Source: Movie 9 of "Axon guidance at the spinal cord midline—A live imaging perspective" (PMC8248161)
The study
The authors culture intact spinal cords from chicken embryos (dissected at about stage HH22, one day after in ovo electroporation) and film the axons of dI1 dorsal commissural neurons at the floor plate, the ventral midline structure that serves as their intermediate target.

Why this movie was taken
Lower magnification recordings had limited resolution, especially in 3D, so the authors repeated them with a higher magnification objective (x40 silicone oil, spinning disk) and 3D deconvolution. No gene is perturbed. dI1 neurons express membrane-bound (farnesylated) tdTomato under the Math1 enhancer, shown in black on a light background; other cells are not visible. The cord lies ventral side down. Single panel, each frame a maximum projection of a z-stack, one every 15 min for 24 h, with a clock in hours. Rostral is up. Vertical dashed lines, of which short segments are visible at the bottom of the frames, mark the two floor plate boundaries. Scale bar 20 µm.

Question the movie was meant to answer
How do individual dI1 axons and their growth cones behave, in shape and path, in and around the floor plate over a day in culture?

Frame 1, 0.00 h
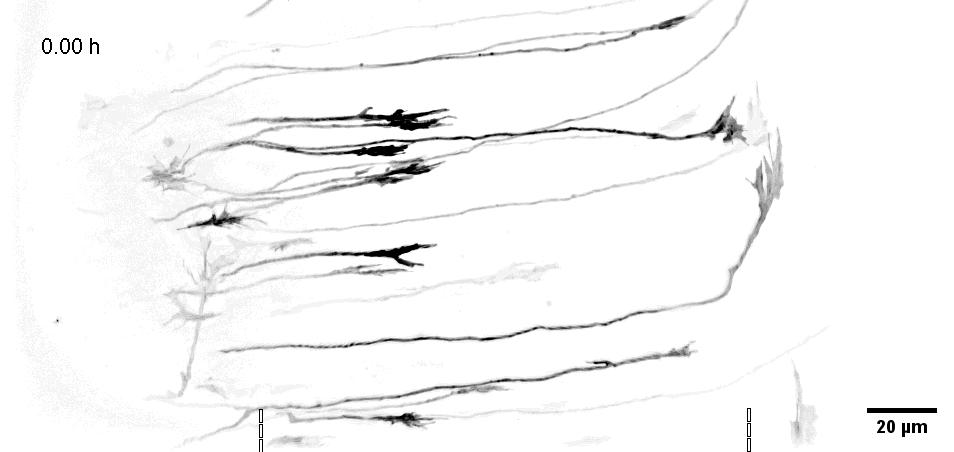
DI1 neurons sit in the dorsal spinal cord and send their axons ventrally to the floor plate, whose glia-like cells are unlabelled here and fill the space between the dashed boundaries. In earlier work, attractants such as netrin-1 and Shh, together with contact through adhesion molecules, bring the axons in. Slit-Robo repulsion then helps expel them, and Wnt and Shh gradients turn them rostrally. Farnesylated tdTomato outlines the membrane of each axon and growth cone, so the movie can test how individual tips change shape and path at each of these choice points.

The system is already mid-journey, with axons at several stages. Several growth cones, slender and aligned with the crossing axis, lie about a third of the way across, and one is forked. Other axons span the whole floor plate, roughly 140 µm. At the far boundary, growth cones are spread into broad, filopodia-bearing shapes, and one shaft bends sharply rostral there, so at least this axon has made the post-crossing turn. At the opposite border, spiky growth cones are probably preparing to enter. A longitudinal axon there may instead have crossed from the other side; a still frame cannot settle its direction.

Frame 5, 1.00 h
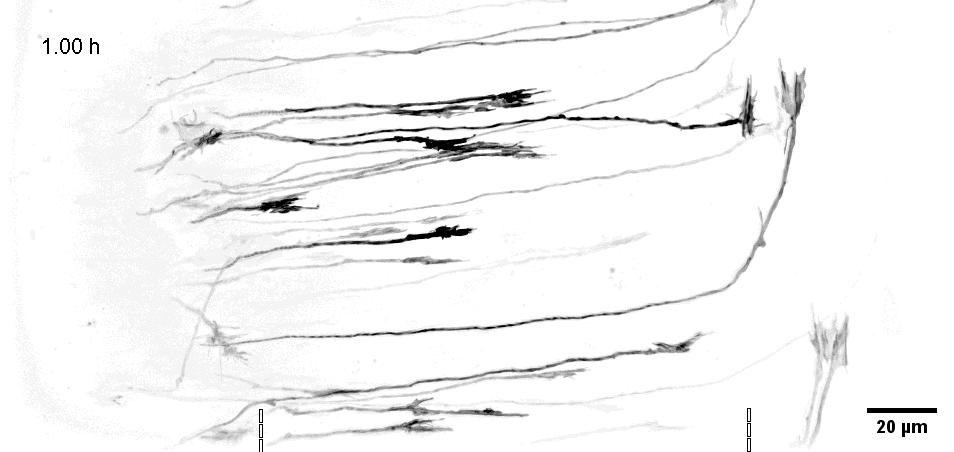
Crossing axons keep extending through the floor plate at individual paces, so they respond to a shared environment but are not in lockstep. One leading growth cone advances nearly 30 µm in the hour beside a slower neighbour, and a border growth cone has now entered. The forked growth cone resolves its choice by half an hour: it withdraws one branch and continues along the other, gaining only about 10 µm. Probably actin and microtubules were stabilised in the surviving branch.

Behaviour changes at the exit. A growth cone there stops advancing across and narrows into a plate aligned with the boundary, consistent with sampling rostral and caudal cues before turning. Another hovers about 13 µm short, reshaping repeatedly with little net progress. Beyond the boundary, two broad, fan-like growth cones climb rostrally, the first by roughly 20 µm, confirming its turn. The longitudinal segment on the entry side now appears continuous with the formerly forked axon, so it may be its approach path, although projection overlap could mimic this.

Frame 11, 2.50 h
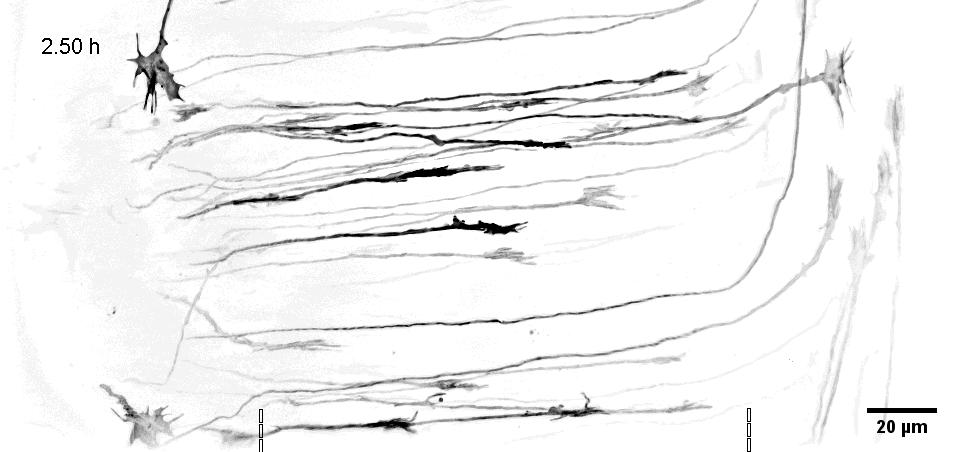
Two growth cones now leave the floor plate, and each negotiates the exit differently. The plate-like one at the boundary first extends a rostral protrusion, then spreads and advances obliquely outward, passing the path of the axon that turned earlier. At 2.50 h it lies about 25 µm beyond the boundary, still probing rostrally and caudally, so flattening there did not commit it to an immediate turn. The previously hovering growth cone resumes advance, fans out at the exit, then narrows and curves rostrally. Such spreading probably widens the area sampled for repulsive and longitudinal cues. Other recordings from this study, turned to show depth, reveal crossing growth cones that are broad dorsoventrally and reorient to the long axis at the exit, so part of the spreading may be a rotation.

Inside, growth cones stay slender in this ventral view and aligned with crossing. One gains over 40 µm in 1.5 h, while the formerly forked axon gains about 15 µm, so pace remains individual. A splayed growth cone at the entry becomes streamlined as it enters, suggesting that the local environment shapes it.

Lateral to the entry, a broad growth cone travels caudally about 30 µm in 45 min. A second, strongly labelled one emerges into the imaged depth about 40 µm from the border by 1.25 h, spreads into a star and moves about 13 µm caudally and medially. Both may be approaching pre-crossing axons, but their origins are out of view.

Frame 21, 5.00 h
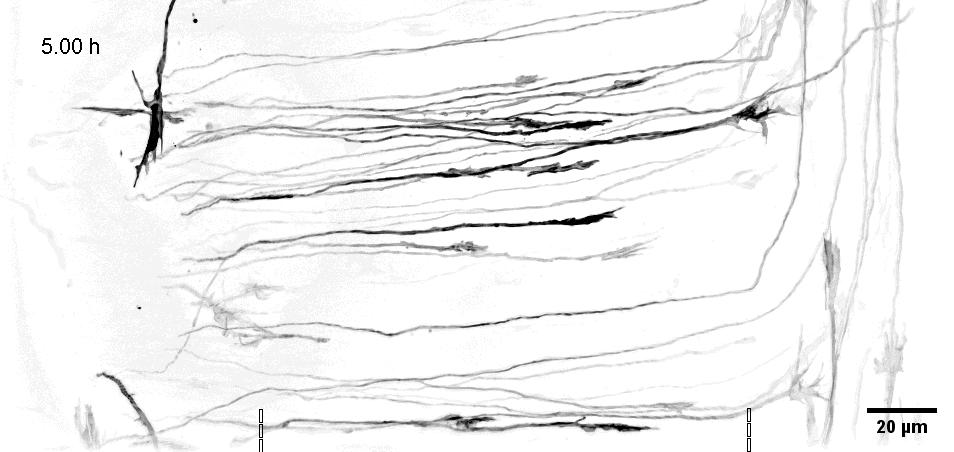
Growth cones now reach the exit in succession, and most that can be followed beyond it turn rostrally. Two or more rostral arrivals spread along the boundary, then climb; a caudal one crosses, fans out and extends a rostral protrusion. The obliquely advancing axon has gone rostrally out of view. Another post-crossing growth cone climbs about 40 µm in 45 min beside established axons, perhaps helped by axon contact.

Inside, two growth cones that had overlapped like a fork separate. The stronger joins a neighbouring axon's path and apparently covers roughly 75 µm to the exit, where strong labelling now flares out; the other slows, gaining only 10-15 µm after 3.25 h. The earlier forked axon gains only about 28 µm, so pace differs even in a shared environment. A fainter axon appears to keep a fork for about two hours, unless two axons overlap.

Beside the entry, a caudally growing growth cone compacts, pulls back briefly, then resumes caudally. From 4.75 h a thin process grows away from the floor plate across its path, its tip about 25 µm out by 5.00 h, while a small growth cone hovers on the floor plate side. The process may be a branch or a separate axon surfacing there; no shaft behind it is seen spanning the floor plate.

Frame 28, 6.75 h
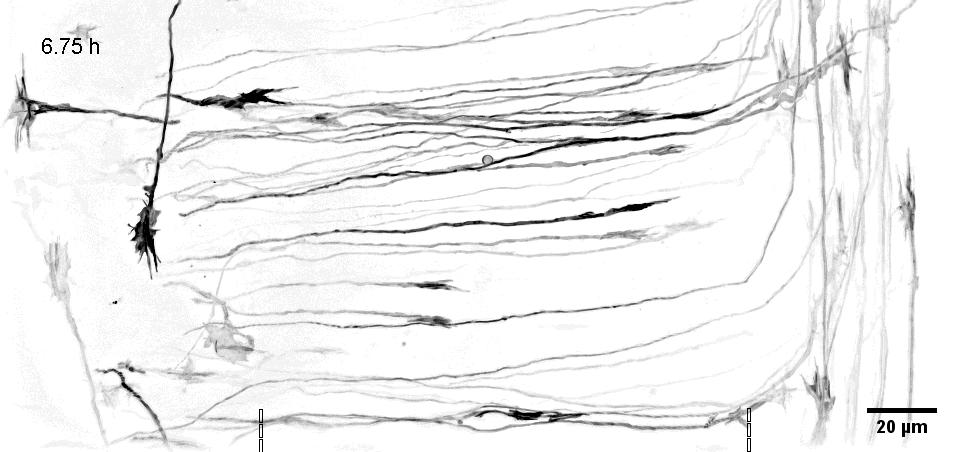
Axons on the entry side now take several headings, not only toward the floor plate. A pale lateral growth cone climbs about 45 µm rostrally; post-crossing axons grow this way, but so do uncrossed dI1 axons on their own side [PMC2704203]. A dark one keeps moving laterally, then splays along the rostrocaudal axis. Its shaft passes the caudally growing axon and ends about 20-25 µm short of the floor plate border, where it probably leaves the imaged depth. No shaft behind it spans the floor plate, and the growth cones that can be followed inside all travel toward the far side, so it is probably a separate axon that has not crossed. The caudal growth cone alternates between streamlined and lamellar while advancing 25-30 µm. Beside it, a spiky growth cone elongates toward the floor plate and its tip enters. Its shaft extends lateral to the caudal axon by 6.50 h, so it is probably a separate pre-crossing axon.

Two more slender growth cones enter side by side and gain about 45 µm each, while a broad one stays at the border, reshaping.

At the exit, the strongly labelled growth cone flattens along the boundary for about half an hour, then advances obliquely, about 30 µm overall. The caudal leader slows on arrival. Behind it, a follower swells between two shafts, which remain parted, perhaps pushed aside or held open by an unlabelled floor plate process. Beyond the exit, a growth cone climbs about 50 µm in 1.25 h.

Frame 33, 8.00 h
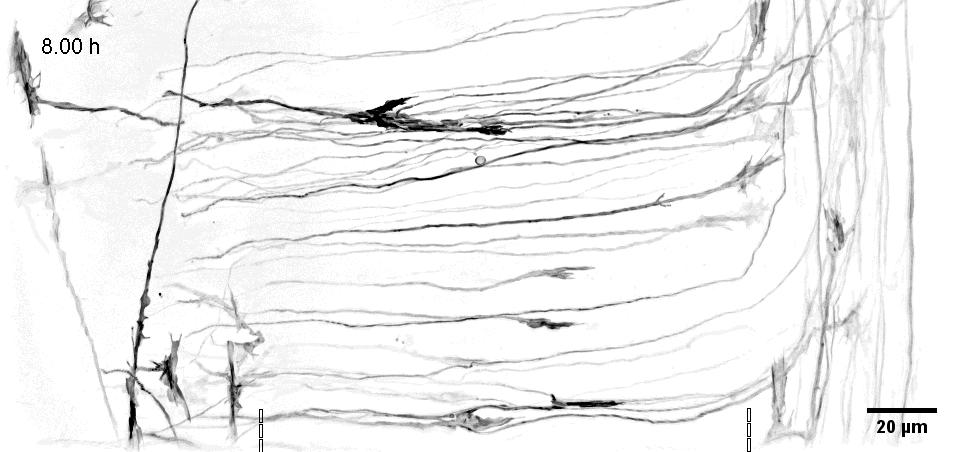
Both sides of the floor plate now show growth cones flattening along the rostrocaudal axis, so this shape seems to mark its borders generally. On the entry side, two neighbouring processes grow toward the floor plate by about 12-15 µm, then spread parallel to its edge, probably sampling before entry. The more lateral of them starts on or beside the bend of an older axon, already extending there at 7.00 h before the caudally growing axon arrives. That axon then meets it, broadens against it, fans out long filopodia by 7.50 h and passes on caudally, so contact neither collapses nor redirects it. The dark laterally growing axon turns rostrally, a heading that fits an uncrossed axon as well as a crossed one.

Inside, the two side-by-side axons each gain 35-40 µm and stay slender. A strongly labelled pair travels in tandem, gaining roughly 40-50 µm, and the rear one forks at 8.00 h. A new follower swells between the previously parted shafts, so the gap outlasted its first occupant.

At the exit, one growth cone curves rostrally without an obvious stall, while two others splay on arrival.

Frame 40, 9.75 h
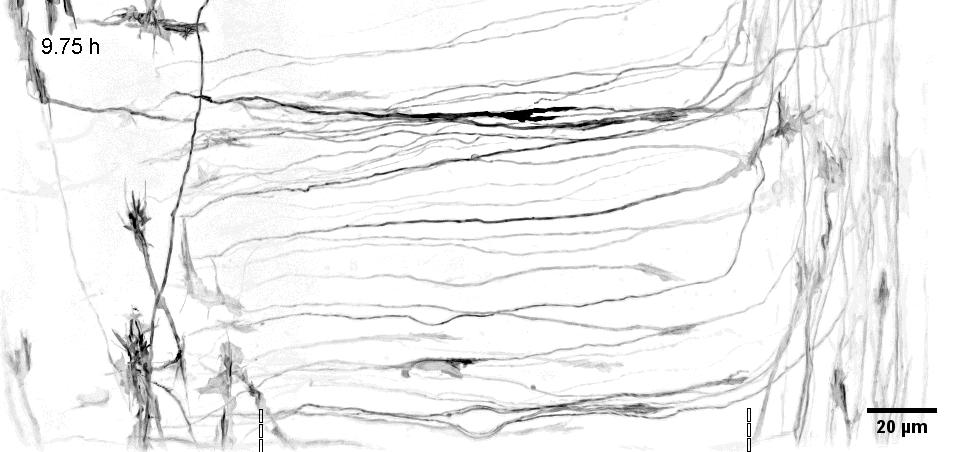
On the entry side, one process abandons its apparent approach to the floor plate and turns sharply rostral. By 9.00 h its flattened growth cone reorients, then bends back across the caudal-growing axon and climbs, gaining about 25 µm in the last half hour and leaving a hooked shaft. My reading that it was sampling before entry now looks incomplete. It came in from the lateral side, beside the bend of an older axon and ahead of the caudal axon, so it is unlikely to be a branch of the latter; within view it has turned without crossing. Another richly filopodial growth cone climbs about 25 µm along the caudal axon, perhaps using it as a substrate, but its heading does not show whether it has crossed.

Inside, the strong tandem pair gains roughly 50 µm each. The rear growth cone resolves its fork by 9.00 h and streamlines, though its tip briefly splits again. A later entrant instead broadens into an irregular lamella mid-crossing, so slenderness is not obligatory. The second follower leaves the gap, which still persists.

At the exit, the strongly labelled splayed growth cone climbs about 15 µm by 9.25 h, then fans out again. A paler one caudal to it stays spread just beyond the boundary, so a pause at the exit can last more than an hour.

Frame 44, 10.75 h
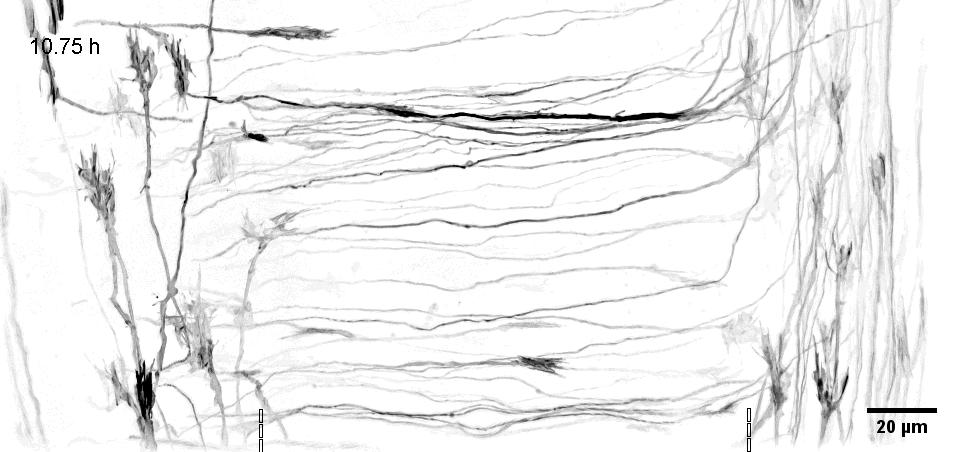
Rostral growth now dominates lateral to the entry, but this direction does not by itself identify post-crossing axons. The hooked axon climbs another 45 µm, confirming its turn. A filopodial growth cone beside it climbs almost as far, diverging from the caudally growing axon, so any guidance by that contact was temporary. Nearer the floor plate, a growth cone climbs about 40 µm along the border, then spreads across the boundary toward the midline at 10.75 h. It may be a pre-crossing axon finding a late entry point, another sign that rostral travel here does not prove crossing.

Farther rostrally, a splayed growth cone crosses the longitudinal axon and enters the floor plate, streamlining as it gains about 35 µm. A compact neighbour stalls after 10.25 h. Inside, the broad lamella streamlines by 10.00 h, gains most of its distance in the first half hour, then widens and slows, so these shapes are reversible.

At the exit, the tandem leader splays, then extends rostrally, while its strongly labelled follower closes in.

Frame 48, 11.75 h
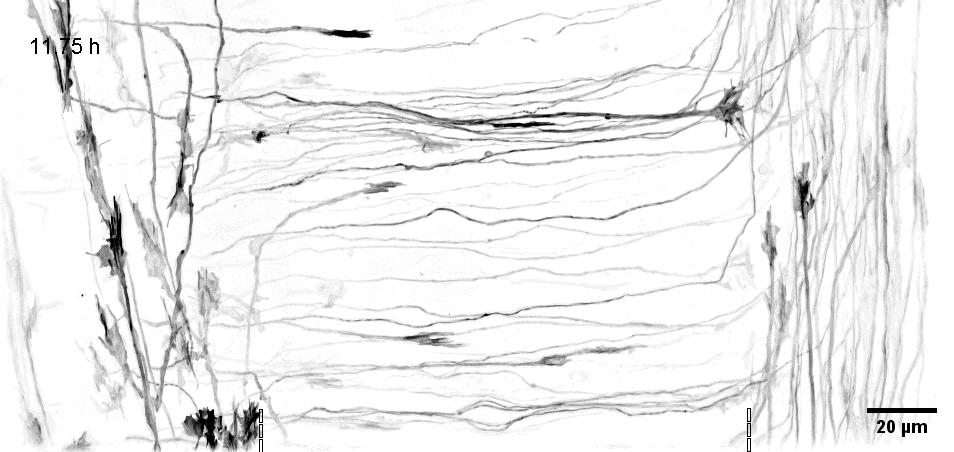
The border axon makes its late entry, which supports the pre-crossing reading. By 11.00 h its growth cone turns almost at right angles and streamlines, then gains about 30 µm across the floor plate. A pale lamella left at the bend shrinks, so the rostral option was probably withdrawn as the midline-directed protrusion was stabilised.

Lateral to the entry, a second axon arcs in from the side and grows caudally about 35 µm beside the longitudinal axon, so caudal approach is not unique to one axon. A strongly labelled growth cone barely moves until 11.25 h, then climbs about 40 µm in half an hour along existing axons, perhaps helped by contact. Three more arrive from the caudal side, spreading near the border; their origin is out of view.

At the exit, the tandem follower reaches the boundary and splays into a star, repeating its leader's pause. Beyond it, one growth cone climbs roughly 55 µm. Inside, the rostralmost crosser stalls after 11.25 h.

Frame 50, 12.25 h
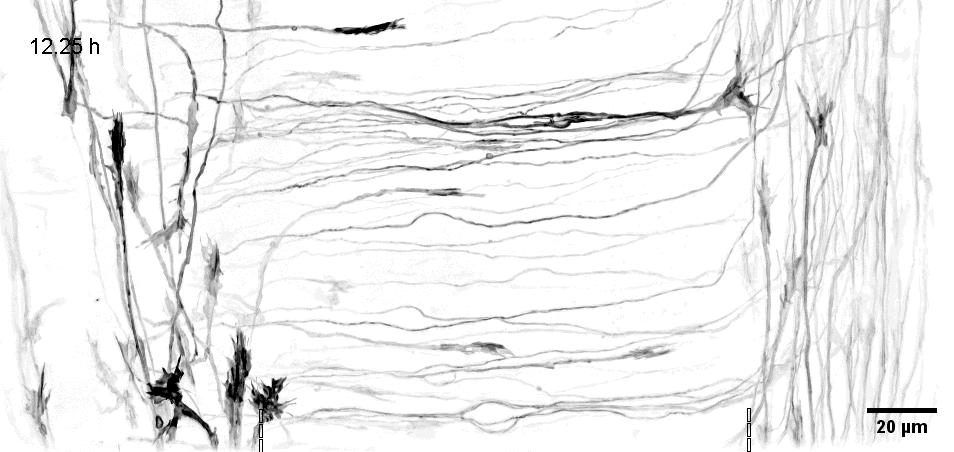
The three strongly labelled growth cones at the entry border now take different courses. One advances obliquely away from the floor plate on a thick shaft that runs caudally and medially out of view, so whether it has crossed is unknown; it splays on meeting the longitudinal axons. Its neighbour elongates, its tip moving about 20 µm rostrally. The third stays star-shaped at the boundary, still apparently sampling. Farther lateral, the strongly labelled climber gains another 27 µm at a steady pace, while the second caudally growing axon slows and by 12.25 h sends a broad protrusion laterally, so its direction may be changing.

At the exit, the tandem follower's star resolves into a rostral protrusion while retaining other processes: it is repeating its leader's sequence of pause, then rostral bias. A growth cone beyond it climbs about 20 µm and forks. Inside, the late entrant stays streamlined, gaining about 17 µm, and the stalled rostralmost crosser resumes, gaining about 10 µm.

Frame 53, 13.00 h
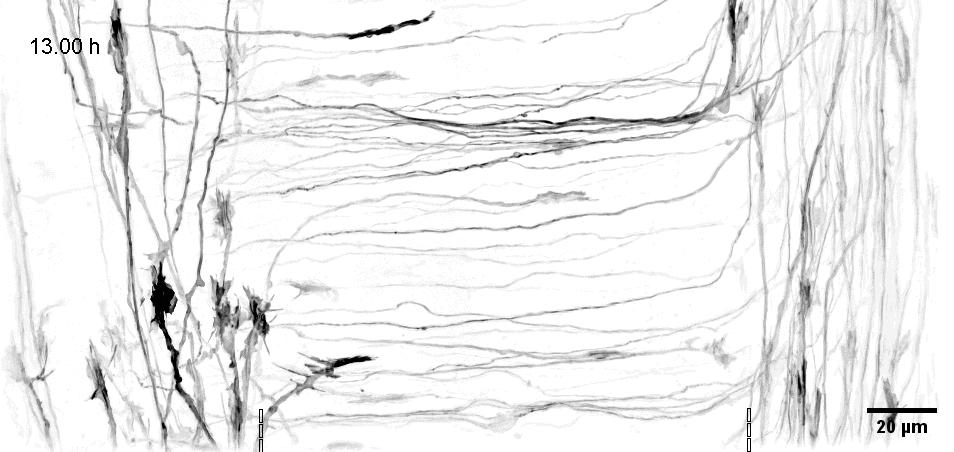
The star-shaped growth cone at the entry border commits to the floor plate, while the one that headed away from it turns rostrally, so similar splayed shapes at one border precede opposite choices. The entering axon sends out a midline-directed process by 12.50 h, then streamlines and gains about 25-30 µm, probably as actin protrusion concentrates on that side; filopodia remain along the trailing region. The other climbs about 27 µm among the longitudinal axons. The elongated neighbour now resolves into two growth cones, so my count was one too low. Both advance and stop beside the border, spiky and still probing.

The second caudally growing axon withdraws its lateral protrusion and resumes caudally by 12.75 h, then shrinks where it meets the obliquely climbing growth cone. This may be a contact response, or it may be partly hidden.

At the exit, the tandem follower completes its rostral turn. Inside, the late entrant gains roughly 35 µm despite widening transiently, so broadening need not mean stalling.

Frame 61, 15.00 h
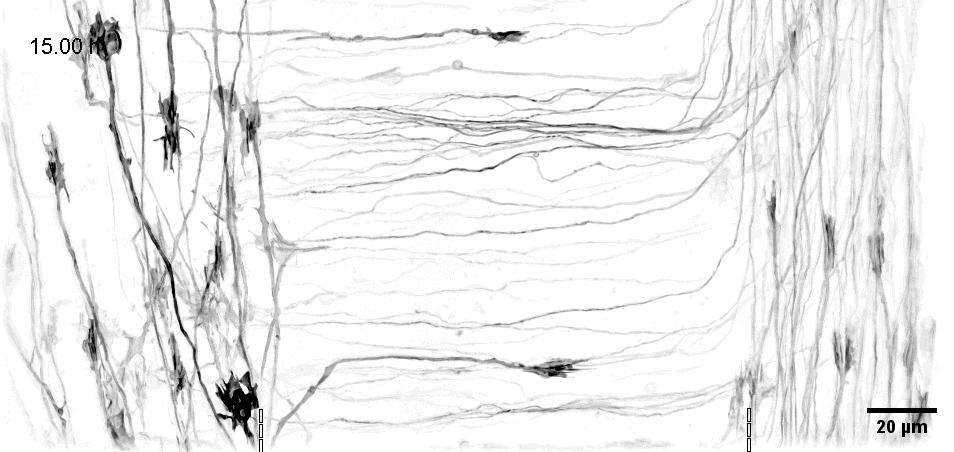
The two spiky growth cones that paused at the entry border both climb rostrally, so probing there need not end in entry. One gains about 60 µm by 14.25 h. The other directs protrusions midline-ward at 13.25 h and again appears to at 14.00 h, then withdraws them and follows the border. A paler growth cone climbs behind it and by 15.00 h extends a process into the floor plate, perhaps choosing what its neighbour rejected. A new, strongly labelled star arrives, elongates rostrally by 14.75 h, then rounds up again, still uncommitted.

Farther lateral, the obliquely climbing growth cone gains about 75 µm. Another moves laterally along the shaft left hours earlier by the laterally growing axon, splays at 13.25 h and turns sharply rostral near the same bend, leaving a right-angled shaft. It probably followed that axon by contact. A dark growth cone arrives caudally among them, so opposing traffic persists.

Inside, the formerly star-shaped entrant gains about 60 µm as its trailing filopodia disappear, consistent with shaft consolidation. The rostral strong crosser loses its rostrally tilted tip, stalls, then resumes straight across after about 14.00 h.

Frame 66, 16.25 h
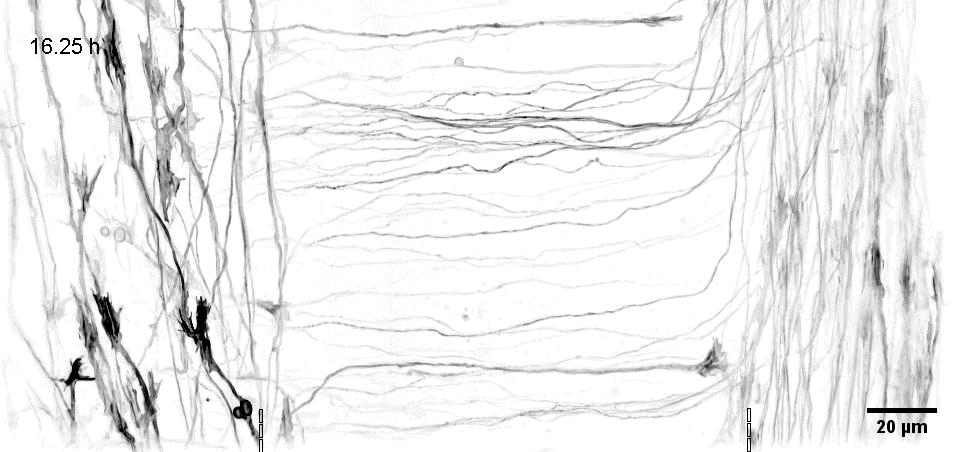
The strongly labelled star leaves the entry border rather than entering the floor plate. It extends rostrally by 15.25 h and forks into lateral and medial lobes by 15.75 h. It then draws the medial lobe in and climbs obliquely about 28 µm in all, trailing a shaft that runs caudally and medially out of view, so whether it has crossed cannot be told. Rounded membrane swellings, of unclear nature, remain on the shaft near where it paused.

The pale growth cone withdraws its process from the floor plate by 15.25 h and apparently continues rostrally along the border, so my suggestion that it was choosing entry was premature. Farther lateral, another strongly labelled growth cone climbs about 20 µm among existing axons.

Inside, the rostral crosser forks, loses its caudal branch by 16.00 h and streamlines, gaining about 45 µm. The former star-shaped entrant gains about 40 µm, slows near the exit, tilts rostrally, then stops and fans out just short of the boundary. This suggests that exit cues begin to act before the boundary is reached.

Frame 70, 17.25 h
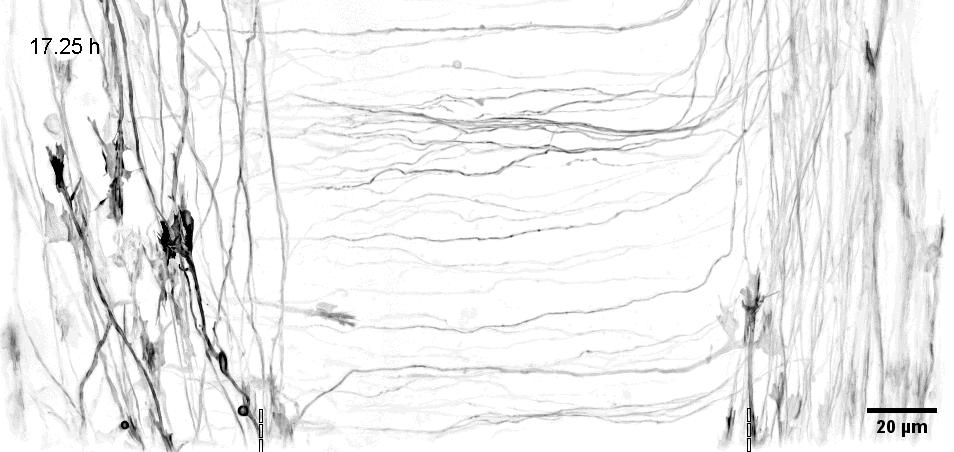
Exit cues seem to act on the medial side of the drawn boundary as well. The rostral crosser tilts by 16.50 h and curves out of view rostrally, its shaft bending roughly 15 µm short of the line extended from below, although the true border may lean inward here. The former star-shaped entrant spreads into a pale lamella at the exit and lingers, still sampling. A strongly labelled axon climbs about 35 µm along the boundary past it, a fast post-turn phase.

At the entry border, a pale growth cone streamlines and enters by about 25 µm. Its shaft reaches back across the border axons to the lateral side, so it is a new arrival and not the one that withdrew from the floor plate.

Farther lateral, a growth cone spreads a broad lamella, crosses the longitudinal axons and advances obliquely toward the midline, so these axons need not capture it. The two strong climbers gain about 25 and 45 µm, while a dark growth cone descends about 35 µm. One rounded swelling moves along the slower climber's shaft toward its growth cone while another stays put, so it is possibly transported membrane.

